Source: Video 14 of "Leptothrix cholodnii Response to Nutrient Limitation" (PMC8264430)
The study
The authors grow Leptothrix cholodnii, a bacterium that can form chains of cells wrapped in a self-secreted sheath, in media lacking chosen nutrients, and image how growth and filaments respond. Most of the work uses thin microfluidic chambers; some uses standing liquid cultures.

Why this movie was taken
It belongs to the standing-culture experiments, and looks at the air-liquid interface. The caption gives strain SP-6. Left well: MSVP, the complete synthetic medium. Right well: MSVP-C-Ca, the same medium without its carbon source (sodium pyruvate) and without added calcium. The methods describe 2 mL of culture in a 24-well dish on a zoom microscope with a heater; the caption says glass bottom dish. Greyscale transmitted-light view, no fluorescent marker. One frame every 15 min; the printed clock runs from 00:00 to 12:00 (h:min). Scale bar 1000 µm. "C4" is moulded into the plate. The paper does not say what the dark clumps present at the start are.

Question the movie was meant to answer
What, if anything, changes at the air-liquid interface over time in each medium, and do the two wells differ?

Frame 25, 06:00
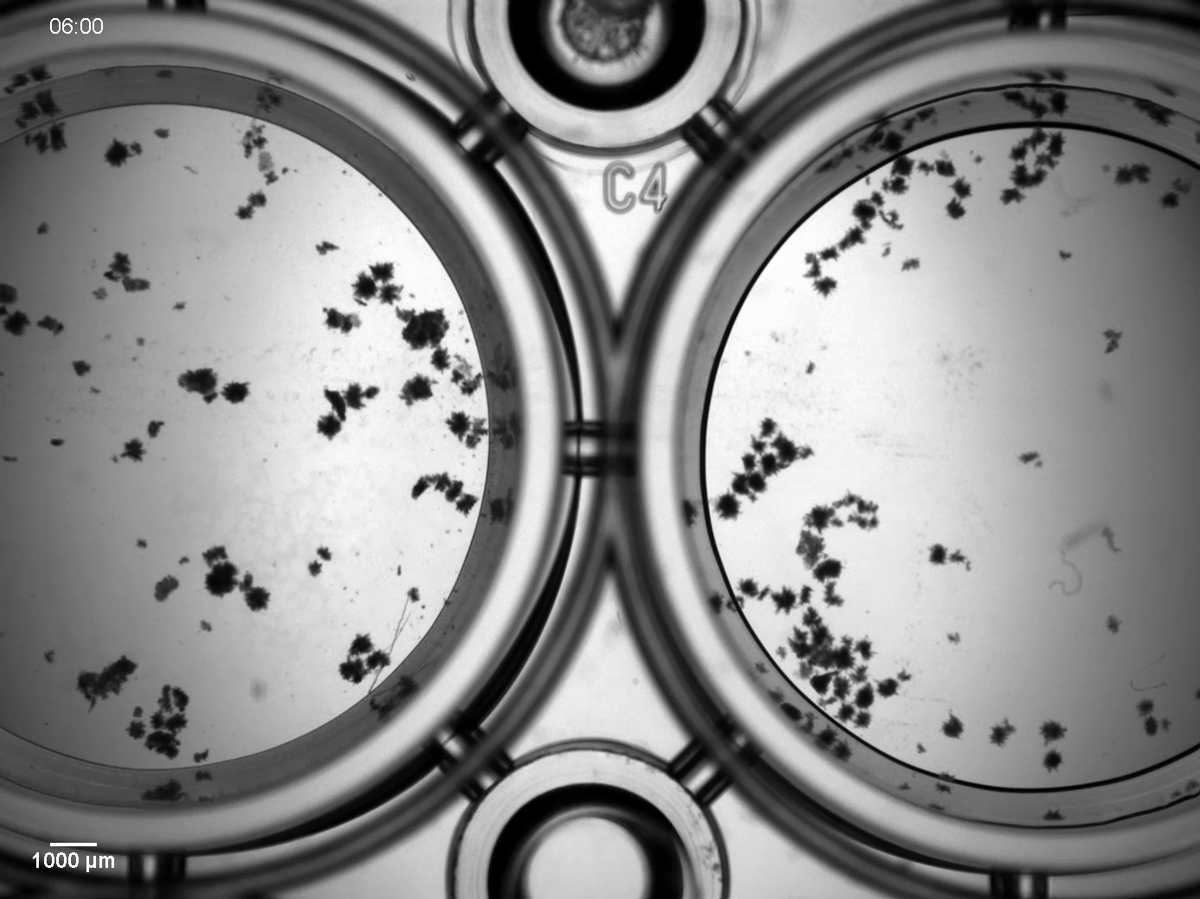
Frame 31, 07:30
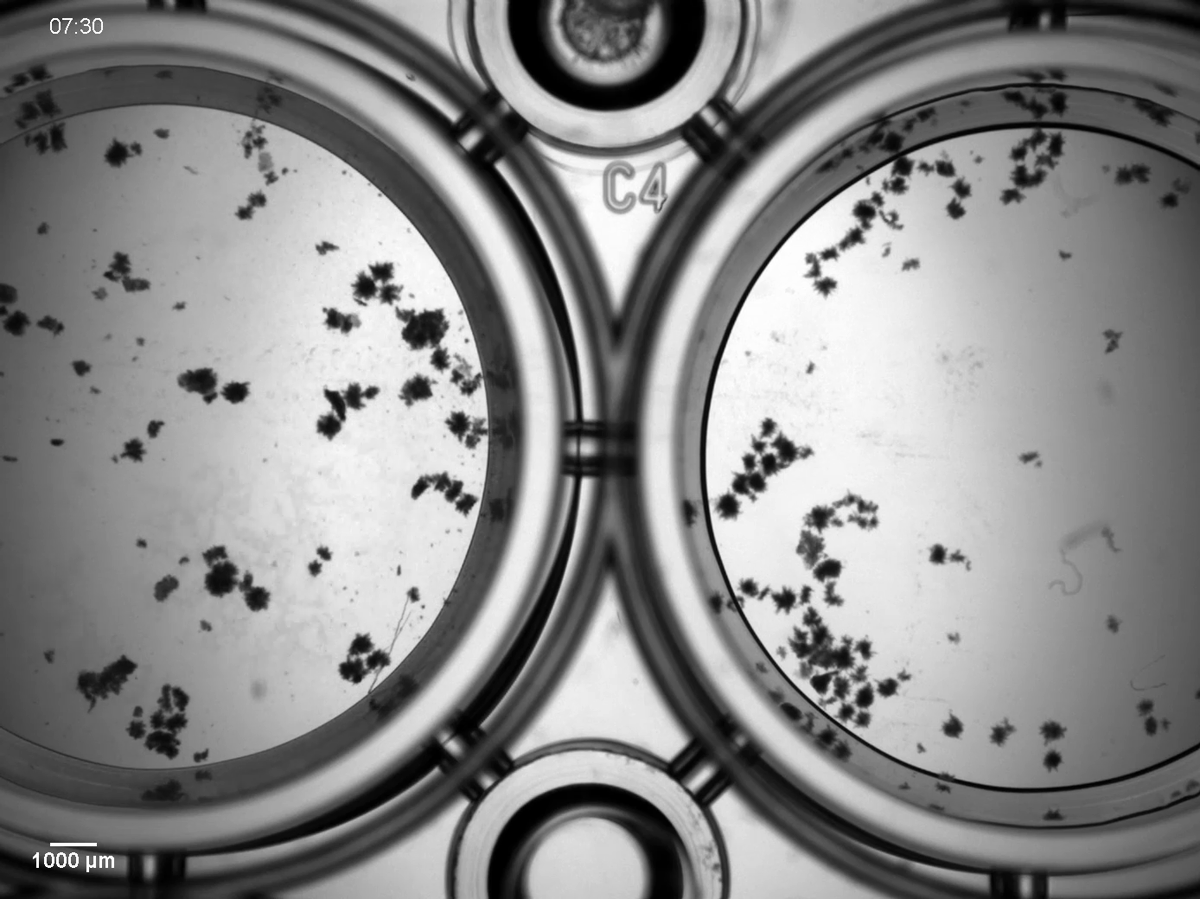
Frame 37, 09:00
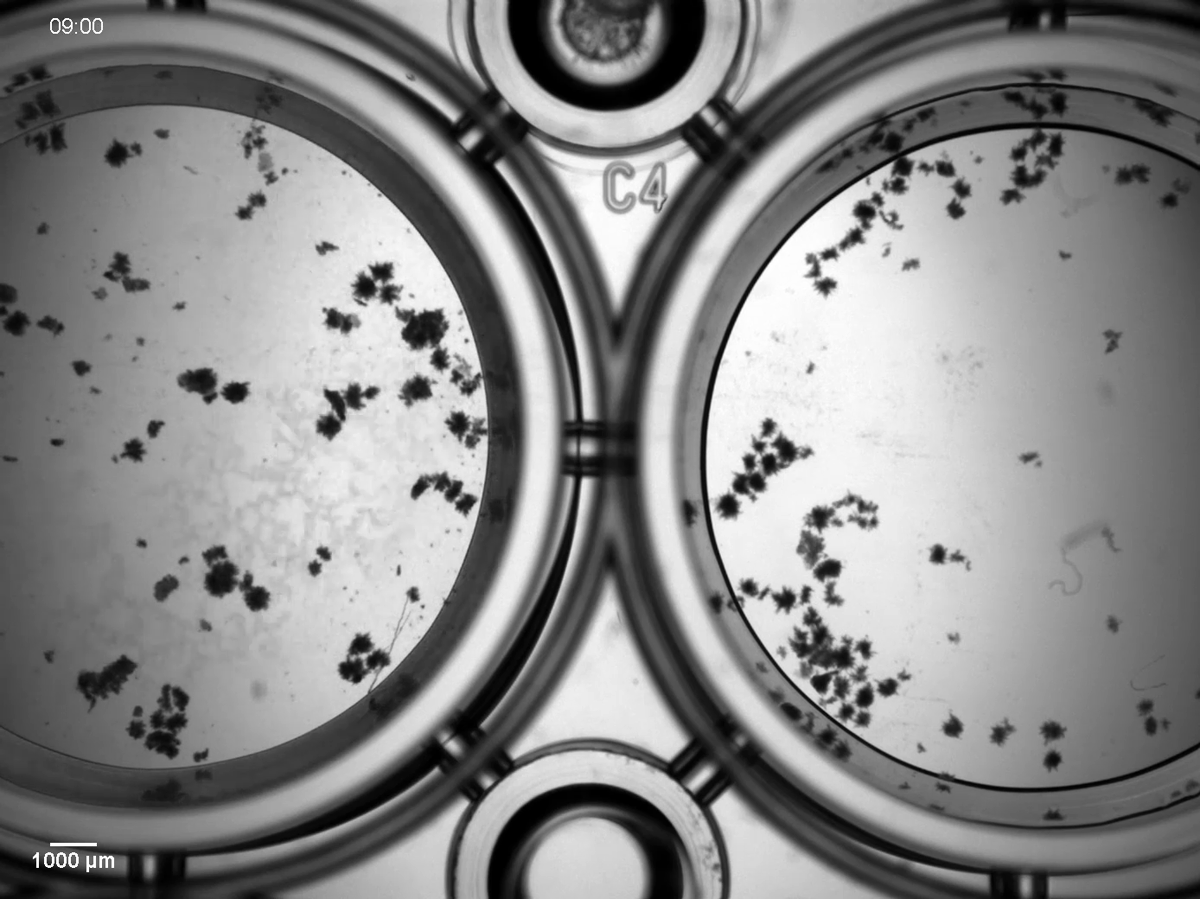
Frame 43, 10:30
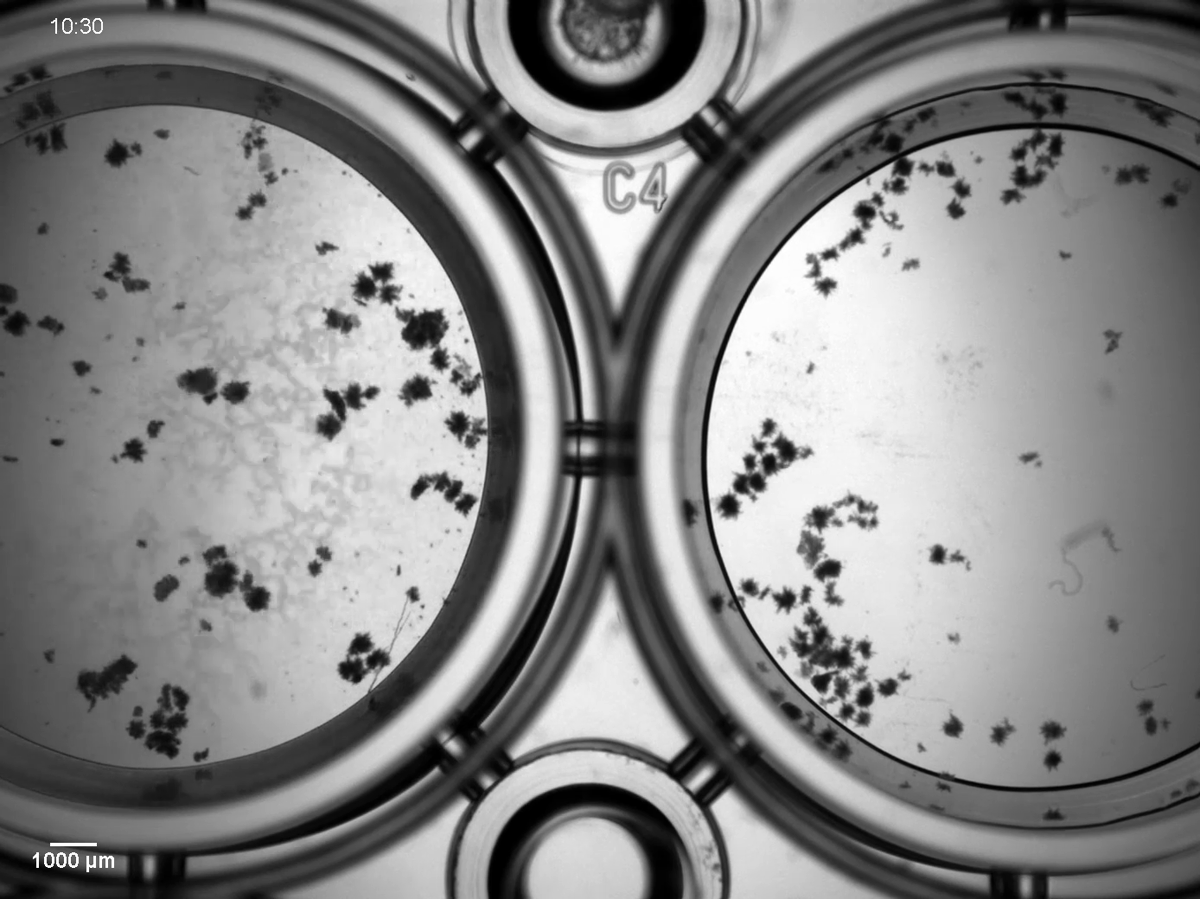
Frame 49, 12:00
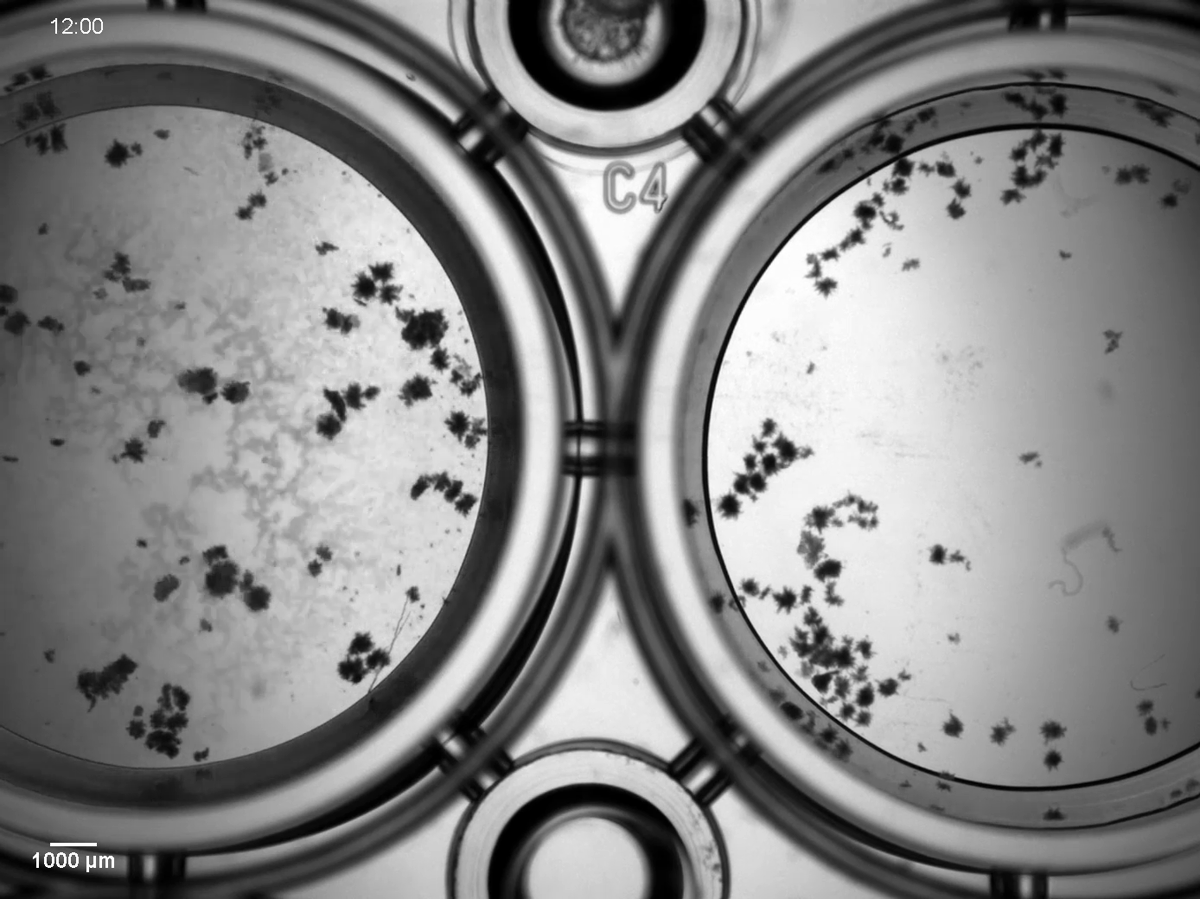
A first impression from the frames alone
The web rotates in one sense, speeds up, shears, then slows. The frames show the pattern carried round the well past stationary clumps. The notes measured about 4° per 15 min at first, a peak near 12° at about 10:45 to 11:00, then about 4° by 12:00, always in the same sense. Pure evaporation or heating in a symmetric well should give radial rolls, so steady rotation needs an asymmetry: a heater gradient, a tilted or uneven meniscus, or a surface-tension gradient. Inference: the rise could reflect flow driven by material the cells release, and the fall could reflect a stiffening film that begins to drag on the wall. The deprived well has no tracer at this level, so the same flow could exist there unseen.

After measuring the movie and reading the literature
A young floating bacterial web spins almost like a disc
In the one fed well filmed, the thin web of bacterial filaments turns about 125 degrees in four hours, always the same way, speeding up and then slowing; most of it turns together, with only a small lag near the middle, and nothing in the movie says what drives it.

What is missing comes first: no beads, cell-free well, temperature record or replicate. The cause cannot be told, and everything below is one well.

Leptothrix cholodnii grows as sheathed filaments that tangle into floating films. In the fed well a faint web is carried round. I asked whether it really rotates, whether it shears, and whether the movie says why.

The rotation is real. Turning each frame onto the next, with fixed clumps masked, gives one sense in 16 of 16 steps and correlations of 0.74-0.86, against about zero for no motion or the opposite sense. The step is 3.4° per 15 min at frame 33, about 13° at 10:30-11:00 and 4.4° at the end, about 126° in all. A patch tracker agrees. The stage moves half a pixel at most, and clumps stay put beneath the web. The first reader's numbers were close.

The shear is small. Measured from the fitted centre, which drifts, rings beyond 70 pixels agree within 10% or half a degree in 14 of 16 steps. With the innermost ring included, only 9 of 16 pass, and the inside lags the outside in 14 of 16. That lag speaks against a strictly rigid raft, though error in the fitted centre may add to it. It is opposite to the outer lag a still wall would give. Synthetic webs with outer lag were detected at the smallest shear tried; the real web shows none out to roughly 300 pixels. Single-motion fits hold for 82-100% of moving patches.

For the slowing, agreement between rings improves with time: 6 of 9 strict failures before frame 42, 1 of 7 after. This fits a stiffening film, but contrast improves too. No outer lag appears as it slows, yet still patches exist near the rim, so wall drag is neither shown nor excluded. The idea that released material drives the rise has timing only, and contrast keeps rising while speed falls. The simplest account is a light web turned passively by slow circulation in a heated, evaporating well; this is inference. A near solid-body vortex of unconnected pieces remains possible. The deprived well has no tracer, so its zero reading is not evidence.

The paper reports film presence and absence only. The nearest known result is vortex-like swimming before pellicle formation in B. subtilis, in the bulk and dependent on motility; related rolls are much faster. What is left as new is a speed profile and near-uniform turning of a young surface web, once. A floating film turning in a warm dish is physically ordinary, so interest is modest.

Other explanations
1) Released material drives the rise (surface-tension gradient). For: speed rises as the web grows. Against: speed falls while web contrast still increases (texture SD 21.6 to 31.8 from f41 to f49). About 15%; not testable here.
2) Stiffening film slows the flow and drags on the wall. For: ring agreement improves with time, strict failures being 6 of 9 steps at f33-41 and 1 of 7 at f42-48, though contrast improves too; pellicles can go from fluid to gel (PMC9005697); still patches near the rim. Against: no outer lag beyond about 0.25° at f45-48, and slippage at the wall is out of view. About 30% as a contributor.
3) Collective swimming or bioconvection, as in B. subtilis. For: similar hours. Against: those streaks move at about 40 µm/s, at most about 1 µm/s here; no swimming data in the source. About 15%.
4) A liquid vortex in near solid-body rotation carrying unconnected pieces. For: the small inner lag means the web is not strictly rigid. Against: uniform turning near a still wall is unusual for a vortex. About 30%.
5) Stage drift, plate rotation or codec artefact: excluded, since clumps, label and right well stay put (drift at most 0.5 px).

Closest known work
Nearest: PMC5884953 (opened in passages): B. subtilis, vortex-like collective motion in wells before pellicle formation, absent in motility and chemotaxis mutants. Same: circulation in a standing well around film formation. Differs: swimming aggregates in the bulk seen from the side. Left as new: a young surface web of filaments turning nearly as one sheet, with its speed profile, in one well.
PMC6499031 (opened in passages): one or two convective rolls of motile cells in the liquid, about 40 µm/s. Differs: in the bulk, far faster.
PMC9005697 (opened in passages): interfacial rheology, film passes from viscoelastic fluid to gel. Differs: no free rotation.
PMC8707295 (opened in passages): thermal convection gives vortices on a free surface in a cylindrical vessel. Differs: liquid helium, turbulent, vortex pair.
PMC7771232 (opened in passages): Haloferax honeycomb patterns; no rotation passages found. PMC11754971 (opened in passages): surfactin speeds pellicle formation; no flow.
Searches gave no report of a spontaneously turning bacterial raft.

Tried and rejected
First patch tracking without removing static background locked onto fixed marks; replaced. Inward convergence and radius dependence about the well centre were rejected as finite-rotation and wrong-centre effects. My first wording, that all rings turn together by about 08:15, was too strong: the strict count is 9 of 16. A right-well null for flow was rejected: no moving texture there. Onset before f30 could not be fixed: 7-23 patches at low contrast, and codec copying.

